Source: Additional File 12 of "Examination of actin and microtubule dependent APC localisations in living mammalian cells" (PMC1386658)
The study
The authors express the tumour suppressor protein APC, tagged with GFP, in cultured COS-7 cells and film where it sits and how it moves at the cell periphery. They also use drugs that disrupt microtubules or actin, and shortened forms of APC.

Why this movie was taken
It is a drug test on live COS-7 cells transiently transfected with full-length human GFP-APC. Cytochalasin D, which disrupts actin filaments, is used at 1 µg/ml, a low dose chosen to cause gradual rather than total loss of cortical actin. The caption says two expressing cells share a contact, with GFP-APC along that contact and on microtubules near a free edge of the upper cell. Single panel, widefield fluorescence, 63x oil lens; the grey scale appears inverted, so dark means more GFP-APC. Microtubules and actin are not labelled separately. The black and white arrows were added by the authors. Stated rate 1 frame per min; no clock is printed, and the time of drug addition within the file is not marked. Scale bar 10 µm.

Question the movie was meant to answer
Does Cytochalasin D change the position or movement of GFP-APC at the cell contact and on microtubules, and if so, how and when?

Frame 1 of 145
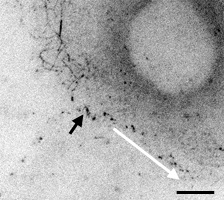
The upper COS-7 cell holds GFP-APC in three places: dissolved in the cytoplasm, on filaments at its free edge, and in clusters along its border with the lower cell. The soluble pool is densest around the nucleus, probably because the cell is thickest there, and is largely excluded from the nucleus itself.

Near the free edge, GFP-APC decorates thin, curved and looping filaments, identified as microtubules by the caption, with denser clusters on some of them. One short stretch is labelled much more heavily and could be a small bundle or a heavily loaded microtubule. In other work, APC binds microtubules directly and through EB1, travels with kinesins toward plus ends, and can stabilise them; overexpression may exaggerate this decoration.

At the contact, GFP-APC forms a broken row of discrete puncta rather than a continuous band, so it probably occupies separate sites. Whether actin, microtubules or junctional proteins hold it there cannot be read from this single label. Gradually weakening cortical actin with Cytochalasin D tests whether actin anchors the contact pool and restrains microtubules near the edge. Both pools are in place now, giving a starting reference, though the drug's addition is unmarked and one frame cannot show movement.

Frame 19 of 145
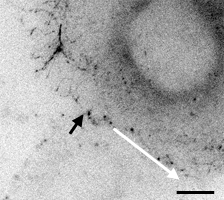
The microtubule-associated GFP-APC near the free edge is being gathered into one focus, while the contact pool stays largely in place. The loose loops first shift and rearrange; then, from about frames 10–13, a dense node forms at the inner end of the heavily loaded stretch and moves 2–3 µm away from the contact. By now labelled arms fan out from it, one reaching toward the free edge, and the area between node and contact holds fewer decorated filaments.

Microtubules have probably been drawn together and bundled, with APC concentrating where they meet. Weakened cortical actin could allow this, since cytochalasin makes actin collapse into foci in many cells, but motors or bundling by overexpressed APC could do the same. Without a marked drug addition, cause remains open.

At the contact, most clusters shift by less than about 1 µm, though some fade and one neighbouring pair becomes a single spot. Other edges are already pulling in: the lower cell's free edge, marked by APC puncta, draws back about 1.2 µm, and in the last few minutes a cell-free gap opens beyond the contact's far end. The contact clusters are so far held more firmly than either the microtubules or these free margins.

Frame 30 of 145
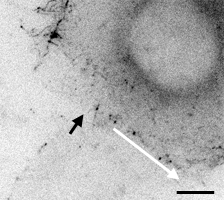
The microtubule focus is still remodelling, and the contact pool has now started to give way at its end nearest the free edge. The node travels about 4 µm away from the contact, grows denser and, from about the middle of this interval, sprouts many short arms. Its long arm toward the free edge thins and breaks up, and the decorated filaments between node and contact largely disappear. Microtubules there were probably pulled away or depolymerised, though loss of APC alone would look the same.

The end cluster at the contact slides about 2.5 µm into the upper cell, mostly in the second half, and stretches into a streak as the fainter chain beside it fades. Its neighbours shift less, and the farthest hardly move. This graded shift suggests that the cell's corner is retracting, perhaps as weakened cortical actin yields to tension, although ordinary retraction could do this too. My earlier view of a firmly held contact pool now fits only the part farther from the edge.

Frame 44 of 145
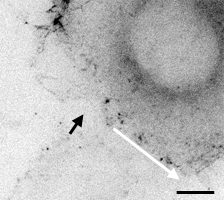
The upper cell's border near the free edge keeps pulling inward, and clusters farther along it are now sliding lengthwise, away from that edge. The end cluster moves about 3 µm, mainly inward, and rounds up from a streak into a compact spot. The next pair shifts about 2 µm, partly inward but mostly along the border; the cluster beyond moves a similar distance almost purely along the border and loosens, while the farthest group barely moves. The nucleus and an interior punctum of the lower cell stay nearly still, so the borders are deforming locally. The lower cell's own free edge draws back about another 1 µm, so both cells are retracting where they meet the open edge, probably because weakened cortical actin no longer balances tension there. The clusters survive as they move, so GFP-APC probably travels with the retreating membrane or cortex rather than dissolving from it.

The microtubule focus drifts steadily another 3–4 µm away from the contact, while its arms thicken, split and loop, so it is still a changing array. A faint curved filament gradually emerges between focus and contact, possibly a microtubule bent along the retracting margin. This qualifies my earlier picture of that area emptying: some filaments there remain or have returned, weakly decorated.

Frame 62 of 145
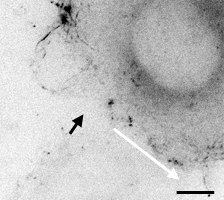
Movement of the upper cell's border is spreading along the contact as a slide away from the free edge. The end cluster, which led earlier, moves only about 1 µm, little more than the slight drift of the whole scene. The next pair moves 2–3 µm along the border and resolves into a short row of spots, the loose cluster beyond moves at least as far, and the farthest group now follows by about 2 µm. That group is therefore not permanently anchored, as my earlier notes might suggest. This gradual spread fits slow loss of cortical support, though ordinary retraction remains possible, and GFP-APC still stays clustered as it moves.

A second dense APC node closes on the first from the side away from the contact, narrowing their separation from about 4 to 3 µm, so decorated microtubules are being gathered from both sides. The first focus has almost stopped moving away from the contact. Near the free edge, several of its arms give way, around the middle of the interval, to one heavily labelled arm that then straightens. Microtubules are probably zippering into a bundle under tension, with APC loading onto it. By the end, thin curved filaments skirt the paler region toward the contact and another runs from the focus toward the nucleus, so microtubules can evidently still occupy or re-enter this region.

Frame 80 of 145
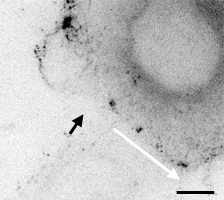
The border between the end cluster and its neighbours gives way near the end of this interval. Until about frame 77, the short row next to the end cluster creeps along the border at roughly 0.1 µm/min; then it jumps about 1.4 µm in three minutes, away from the free edge, and compacts into one spot. Within about a minute of that jump, the end cluster turns back toward the free edge, though by only about 0.3 µm so far, and the farthest group speeds up. Neighbours starting to part in opposite directions suggest that a tension-bearing stretch of cortex or adhesion failed, perhaps as weakened cortical actin yielded; a steady flow of cortex or motor transport would not readily do this. GFP-APC still stays clustered.

The heavily labelled arm curves, kinks abruptly at about frame 71 and hooks back near its tip, then resolves into puncta, so it was probably buckling under compression; my earlier suggestion of tension does not hold for this stage. Its dense stretch first shifts outward, consistent with APC transport or sliding microtubules. A chain of APC grows heavier along the adjoining margin, possibly supplied from this arm. Meanwhile the two dense nodes fuse into one by about frame 76, and on the inner side of the combined focus arms lengthen and curl into a tangle, so the array is still being rearranged.

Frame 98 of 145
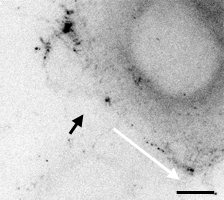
The contact pool is splitting in two directions: its end cluster slips back about 1.5 µm toward the free edge, while the spot next to it slides about 6 µm along the border the other way, opening the gap between them from about 10 to 18 µm. The nucleus does not move toward the free edge with the end cluster, so this is local. The long slide runs at about 0.6 µm/min for the first six minutes, then slows as the spot draws out into a row of puncta. Fast onset, slowing and opposite directions fit recoil of a cortex released between the two clusters better than kinesin transport, which is typically far faster. The compaction I described earlier was therefore temporary. The farthest group moves 2–3 µm in the same direction as the row.

The microtubule array loses reach. The filament curving along the margin fades early; a straight, heavily labelled arm extends to the edge by mid-interval, then bends and breaks up, leaving GFP-APC clusters at the margin. The inner tangle gathers into a thicker branched arm, then fragments. Microtubules probably depolymerised or shed APC. The focus itself persists, now edging about 1.3 µm back toward the contact, so focus and end cluster are closing on each other.

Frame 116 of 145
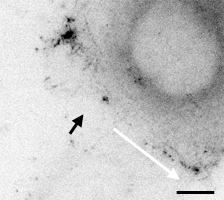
The microtubule array is tightening around its focus while microtubules still reach outward. The focus moves steadily about 2 µm back toward the contact, as the nucleus stays put. Its arm toward the free edge shortens, with the outer clusters drawn in to a dense stub, though one punctum at the margin holds its place and is probably anchored separately.

From about frame 102, thin decorated filaments appear on the nuclear side of the focus, and short curved ones come and go along the margin toward the contact. There, APC gathers into one bright dot at about frames 110–113, then spreads back along short filaments by frame 116. The same study describes APC puncta merging at a microtubule tip during shrinkage and spreading out again during growth, so this may be one such cycle. This qualifies my picture of an array simply losing reach: microtubules there are probably still growing, or being reloaded with APC.

At the contact, the end cluster slips a further 0.7 µm or so toward the free edge and the focus, so its recoil is dying away. The row of puncta stretches from roughly 5 to 8 µm along the border because its rear puncta hold while its far end advances, and the farthest group follows by about 1.5 µm. The cortex is probably still being drawn away from the edge, yet GFP-APC stays clustered.

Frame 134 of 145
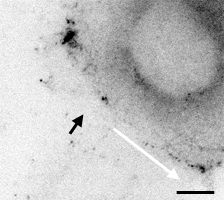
Movement of the contact's end nearest the free edge has almost stopped, but the cortex farther along is still being drawn away from that edge. The end cluster shifts only about 0.3–0.5 µm. The inner spots of the row and its dense leading cluster advance about 1.5 µm, while two small puncta behind them stay put. The gap behind the moving spots therefore widens, suggesting local anchoring rather than a border sliding as one unit. GFP-APC remains clustered, so its attachment has outlasted the deformation.

The focus moves only about 0.5 µm, and its dense stub is absorbed into a compact oval, perhaps by further bundling. On its nuclear side, one long filament persists to about frame 125, shortens and breaks into puncta by frame 128, reappears faintly along the same line at frames 129–130, then is lost: the microtubule probably lost and briefly regained APC, or depolymerised and regrew. At the margin, APC filaments rearrange and a bright punctum forms near the outer end of short filaments by about frame 130, probably APC gathering at a microtubule tip as before. Microtubule turnover probably continues after the large movements have slowed.

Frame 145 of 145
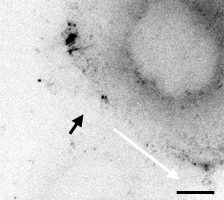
The end of the contact nearest the free edge is now almost fixed, while microtubules around the focus keep reorganising. The end cluster moves less than 0.5 µm. The leading cluster farther along still advances about 1 µm but looks looser and fainter, so some GFP-APC may be leaving it, although a small focus change could do the same. The two puncta behind it still hold.

Curved filaments along the margin become clearer by frames 138–139, then break into puncta. Over the same minutes a new arm lengthens from the focus toward the nucleus, reaching about 6 µm, and its base becomes dense by the end. Microtubules are probably growing or being reloaded there, then bundling, while others depolymerise or shed APC.

Across the movie, both pools were displaced, but neither was abolished: GFP-APC stayed clustered at the contact and on microtubules. This fits gradual cortical weakening with actin influencing position, but without a marked drug addition or control, Cytochalasin D's causal role and timing remain unproven.

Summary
GFP-APC in the upper COS-7 cell occupies three pools: a soluble pool, microtubules near the free edge, and discrete clusters along the contact. Times assume one frame per minute.

During the first 18 minutes, decorated microtubules gather into a dense focus, which lasts to the end. It moves away from the contact until about 50 minutes, fuses with a second node by about 76 minutes, and then returns about 4–5 µm toward the contact, mostly after 80 minutes. Its arms straighten, buckle, break into puncta and reappear, so microtubules probably keep growing, bundling and depolymerising, or exchanging APC.

At the contact, clusters move little for about 15 minutes. The cluster nearest the free edge then moves inward, mainly from 24 to 44 minutes, while clusters farther along start sliding along the border away from that edge, the farthest last. The lower cell's free edge draws back as well, by almost 5 µm by 80 minutes. At about 78 minutes the end cluster reverses toward the free edge as its neighbour jumps the other way at about 0.6 µm/min. Their gap widens from about 10 to 18 µm by 98 minutes, and movement then slows.

Clusters survive being moved. The simplest reading is that they ride on a cortex or membrane that contracts and locally gives way, though actin itself is unseen.

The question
The movie answers this partly. GFP-APC changes position in both places but is not lost from either. Contact clusters shift inward and along the border (frames 19–77), then part abruptly (frames 78–98). Microtubule-associated GFP-APC condenses into a focus by frame 19 and keeps rearranging through frame 145.

Companion movies strengthen an actin explanation. In untreated cells, contact puncta hardly move over about 15 minutes. With GFP-actin, the same drug dose weakens the cortical belt and makes it contract along the cell edge, much as these clusters slide. Contact clusters also outlast nocodazole, so they do not need intact microtubules. The position of contact APC therefore probably follows cortical actin. The drug effect on microtubule-associated APC is less certain, because untreated cells also hold dense tangles of APC-decorated microtubules at their corners. Onset cannot be set: drug addition is unmarked, and the file has no untreated period identified. Frames one minute apart are too coarse to test fast APC transport. General dimming may partly be bleaching.

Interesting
1. The contact splits within about a minute: at frame 78 one cluster turns back as its neighbour jumps away and the farthest group speeds up. Rupture of a tense cortical belt or loss of an adhesion could do this. I am confident of the timing and directions, but the rupture is a guess. Co-imaging actin and cadherin, with laser cuts or myosin inhibition, would test it. Later, two small puncta hold while the leading cluster advances, so anchoring may vary along the border.

2. A microtubule-associated APC focus persists for about two hours, absorbing a second node while its arms turn over. It could be APC-bundled microtubules, an aggregate caused by overexpression, or APC caught on a cytochalasin-induced actin focus. I am confident it persists, but unsure what it is. Imaging tubulin and actin together, FRAP, and endogenously tagged APC would separate these.

3. A heavily loaded arm kinks abruptly at about frame 71 as APC increases at the adjoining margin, a few minutes before the contact splits. Compression and APC delivery may be linked, and both events may reflect one cortical contraction, but this is a guess. Faster imaging with labelled tubulin, actin and photoactivatable APC would show whether that arm supplies the margin.

